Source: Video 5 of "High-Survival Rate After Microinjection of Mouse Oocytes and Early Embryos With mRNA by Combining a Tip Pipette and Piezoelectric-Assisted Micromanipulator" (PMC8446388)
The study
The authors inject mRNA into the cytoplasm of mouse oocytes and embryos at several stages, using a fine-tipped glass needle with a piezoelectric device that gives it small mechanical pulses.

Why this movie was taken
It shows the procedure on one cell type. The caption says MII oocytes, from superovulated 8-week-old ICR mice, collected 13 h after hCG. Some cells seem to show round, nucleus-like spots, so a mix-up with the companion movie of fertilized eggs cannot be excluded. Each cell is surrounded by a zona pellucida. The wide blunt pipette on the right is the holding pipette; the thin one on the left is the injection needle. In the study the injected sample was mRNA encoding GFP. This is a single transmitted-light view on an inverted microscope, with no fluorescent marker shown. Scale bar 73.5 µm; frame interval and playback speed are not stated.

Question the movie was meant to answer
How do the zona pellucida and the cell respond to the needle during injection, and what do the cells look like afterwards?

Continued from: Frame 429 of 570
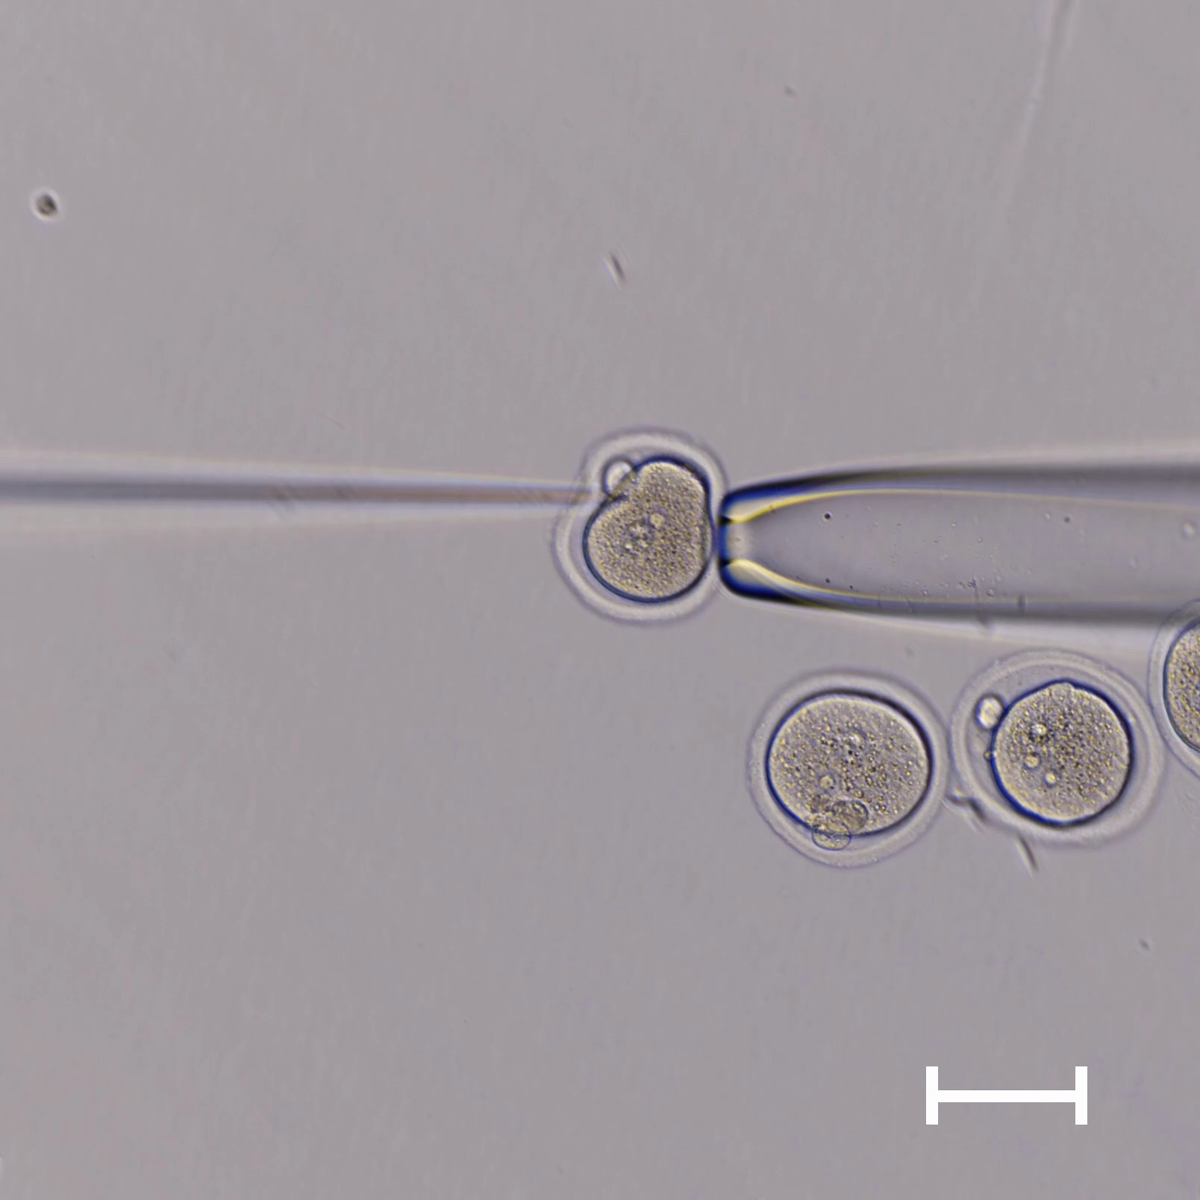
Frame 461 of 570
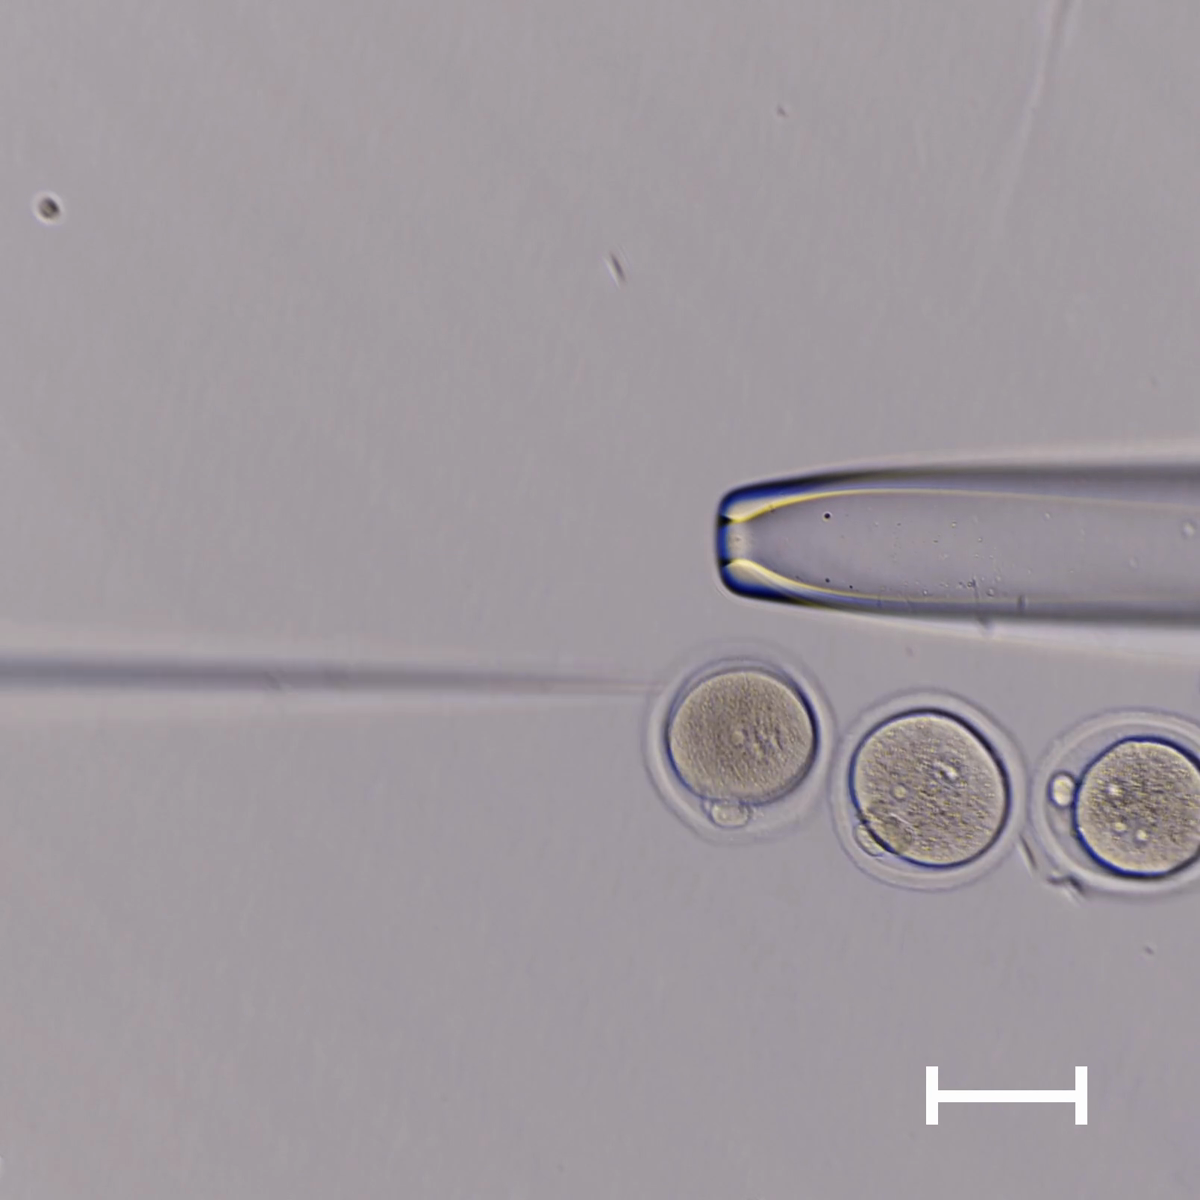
The fifth egg probably receives fluid, then is held so firmly by the needle that it follows it. Its notch stays steady until about frames 439-440, when a darker patch roughly 9 µm wide appears about 20 µm beyond the notched membrane, in line with the needle. The notch then eases while the needle stays in place, as expected once a stretched membrane breaks and lets fluid in.

The needle next pulls back, and the egg leaves the holding pipette with it, about 70 µm, the tip keeping its place beside the polar body. It is carried back to the pipette with the needle still engaged, and only there does the needle slide out, leaving a round egg. This is the best evidence so far that the needle had passed through the zona, whose narrow hole gripped the shaft until the pipette held the egg. A puff from the pipette might start such a move but would not keep the tip at one spot on the coat in both directions.

The fifth egg is then pushed aside, about 70 µm across, with its polar body retained and no visible leak; that mRNA entered is not shown. Streaked granules reflect movement.

The fourth egg, oval until now, looks nearly round after turning, so it probably shows another face of an uneven cell, not late recovery. The third egg remains intact.

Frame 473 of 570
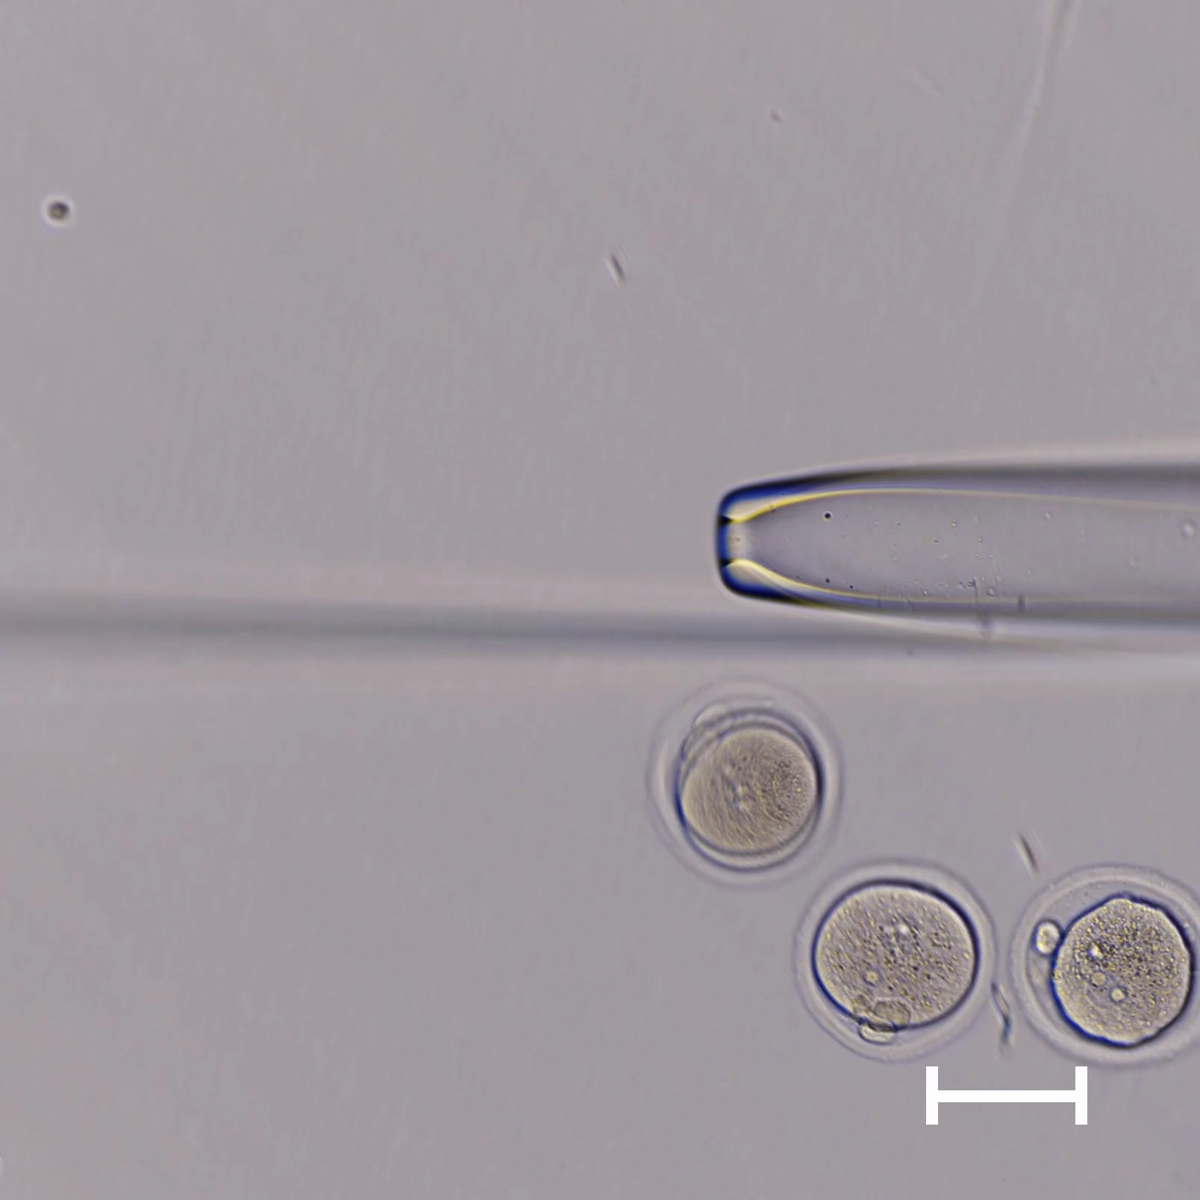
The last needled eggs are being swept away from the holding pipette as intact units, with no new injection. The needle pushes the fifth egg about 70 µm away, then lifts clear without taking the egg along, so the grip seen during withdrawal is over and the tip now only pushes from outside the coat. The raised, out-of-focus needle then passes over this egg, which shifts back toward the pipette as its polar body completes a roll of roughly 140°, probably from drag or glancing contact. Its doubled border is overlapping images of motion.

The fourth and third eggs move about 80 µm. The fourth looks oval again, about 69 by 79 µm, supporting an uneven shape seen from different sides. The third keeps its scalloped surface, polar body and closed membrane. The curved strand travels with its zona, but the straight one stays fixed, so it is settled debris rather than part of that coat.

None of the three leaks granules or collapses; mRNA delivery remains unproven.

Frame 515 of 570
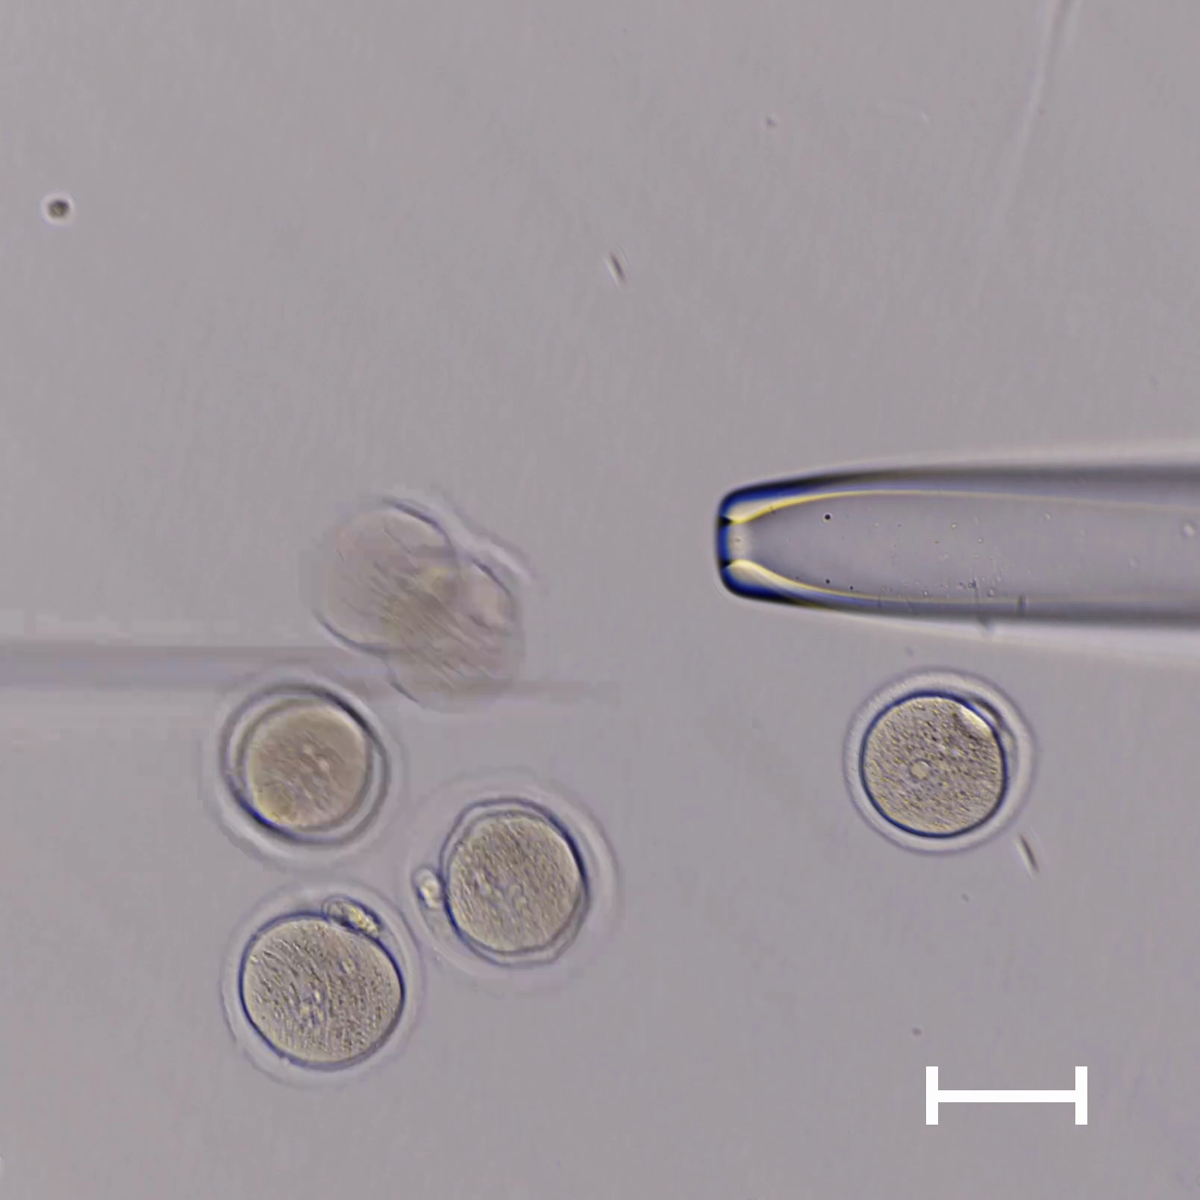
All the needled eggs are now being gathered away from the holding pipette, and no new dent or injection is visible. The fifth egg first returned to the pipette with the raised needle clear of it, so suction is the likely driver, then was moved off again with its outline round.

The fourth and third eggs travelled nearly 300 µm. The fourth rolled through roughly half a turn, its polar bodies going from below to above, while the third's polar body stayed on the needle side, so it mostly slid. Off-centre pushes or shear in the fluid probably turn each zona with its egg. The fourth remains oval and the third angular.

The egg still near the pipette is the first, which came back last, its flat polar body now lying on the side facing the pipette. The second, with a hollow beneath its polar body material, is being swept by the needle past the others; its pale double shape is overlapping positions, not division or lysis.

The curved strand no longer accompanies the third egg, so it was probably only loosely attached. The clearly visible eggs remain intact, but mRNA delivery remains unproven.

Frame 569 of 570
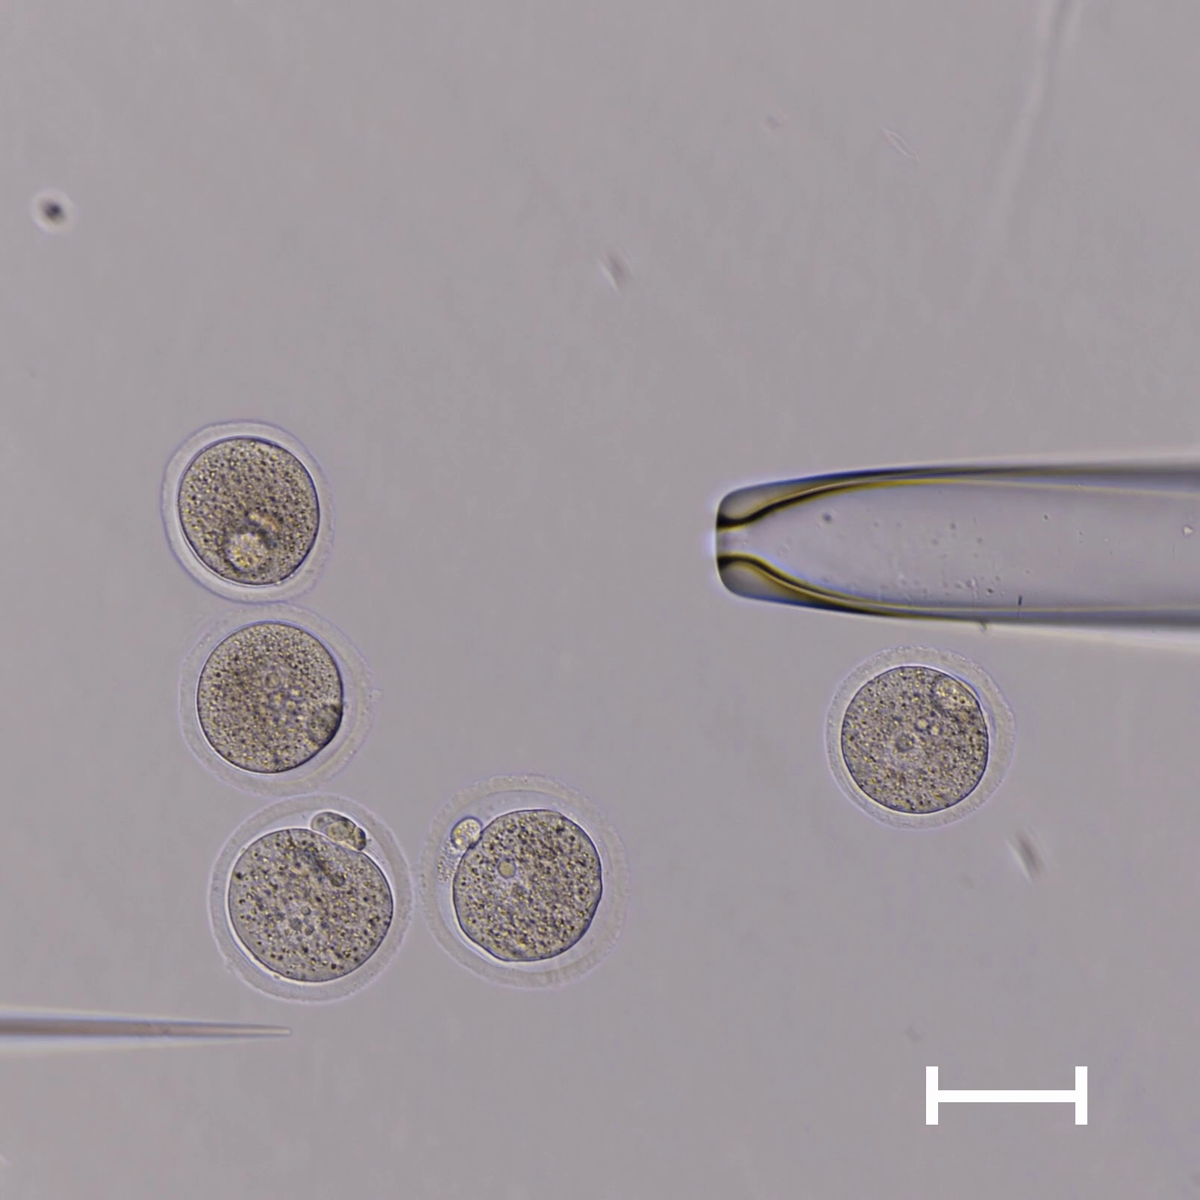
All five eggs end the session intact, so the handled cells survive in the short term. Each has a thin, closed membrane around granular cytoplasm, inside a continuous zona, with no collapse or leak. The sharper borders and darker granules reflect a refocus, not a cytoplasmic response. The fourth egg remains large and slightly oval, and the third faintly angular, so neither feature grew worse after indentation.

The second egg, on the holding pipette's axis, first moved about 90 µm toward the pipette. With the needle clear, it then drifts about 85 µm away again, slowing as it goes. The fifth egg beside it moves about 50 µm and the lower pair under 20 µm, a gradient that suggests weak outflow from the pipette after earlier inflow or handling.

The clearest internal bodies are about 9 µm, compatible with large nucleolus-like bodies or vacuoles. Larger ones, about 20 µm, are probably polar bodies overlying the eggs, though pronuclei are possible. The last frames show survival after probable injection. A sealed wound looks like an unbroken membrane here, so whether each egg received mRNA would have to be read from later GFP fluorescence.

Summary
Each mouse egg behaves as a fluid-filled elastic body: the zona pellucida and the cortex beneath it carry force, and nearly incompressible cytoplasm shifts sideways. Five eggs passed the holding pipette in turn (frame interval unknown, so times are frames), and each went through much the same sequence. The tip rested at the zona with little deformation, then advanced and folded the egg surface, twice or more in the second, third and fourth eggs. During a steady hold, a compact darker patch 8-12 µm wide appeared abruptly in the cytoplasm 15-25 µm beyond the dented membrane, in line with the needle: at about frame 44 in the first egg, 138 in the second, 237 in the third, 345 in the fourth and 439 in the fifth. Each egg rounded up within a few frames of the needle's withdrawal. The fifth was carried about 70 µm by the retreating needle (446-448), which slid out only after the egg was back at the pipette (453). Off-centre pushes turned zona, egg and polar bodies together. By 569 all five eggs had closed borders and contained granules. The third egg's uneven surface and the fourth's oval shape were present before needling.

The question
The movie largely answers it. The zona resists with little deformation while the tip works on it, then is notched inward with the egg; in the third egg, with its wide perivitelline space, the membrane carries most of the dent beneath a coat that the needle crosses. The membrane stretches deeply and holds until the cytoplasmic patch appears. In the third, fourth and fifth eggs the needle-side dent then eases before the needle leaves. The likely reading is that a piezo pulse breaks the stretched membrane and a small volume enters. The fifth egg's hitch on the needle suggests a narrow hole gripping the shaft. Recoil without leakage, lysis or a lasting dent suggests quick resealing, and all five look intact at 569. No frame shows a clean hole, the tip inside the cytoplasm or the membrane edge closing. mRNA identity, translation and later development are not shown.

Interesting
1. These are probably fertilized eggs. They have smooth and granular polar bodies together (second and fourth eggs), clustered clear bodies, and, in the third egg, two such bodies within a smooth, granule-poor oval resembling a pronucleus. In mouse zygotes several small nucleolus precursor bodies form in pronuclei and then fuse (PMC6101414). The companion file captioned as fertilized eggs shows 2-cell embryos and the one captioned as 2-cell shows 4-cell embryos, so the series appears shifted by one stage. Moderate to high confidence; a fragmented first polar body and vacuoles remain possible. DNA, lamin and spindle staining would decide.

2. The patch marks the moment of probable delivery. Injected fluid displacing granules is the simplest cause; compression ahead of the tip could also darken the cytoplasm, but should come with the advance, not abruptly during a steady hold. High confidence in the change, moderate in its cause. Injecting a fluorescent dye with the mRNA, and pressing without a pulse or injection, would separate them.

3. The third egg was scalloped before contact, and the fourth stayed large and uneven. Cortical tension, volume or egg quality may vary between cells. High confidence that both features preceded needling, low in the cause. Cortical actin imaging, osmotic changes and tracking each egg's GFP and development would test this.

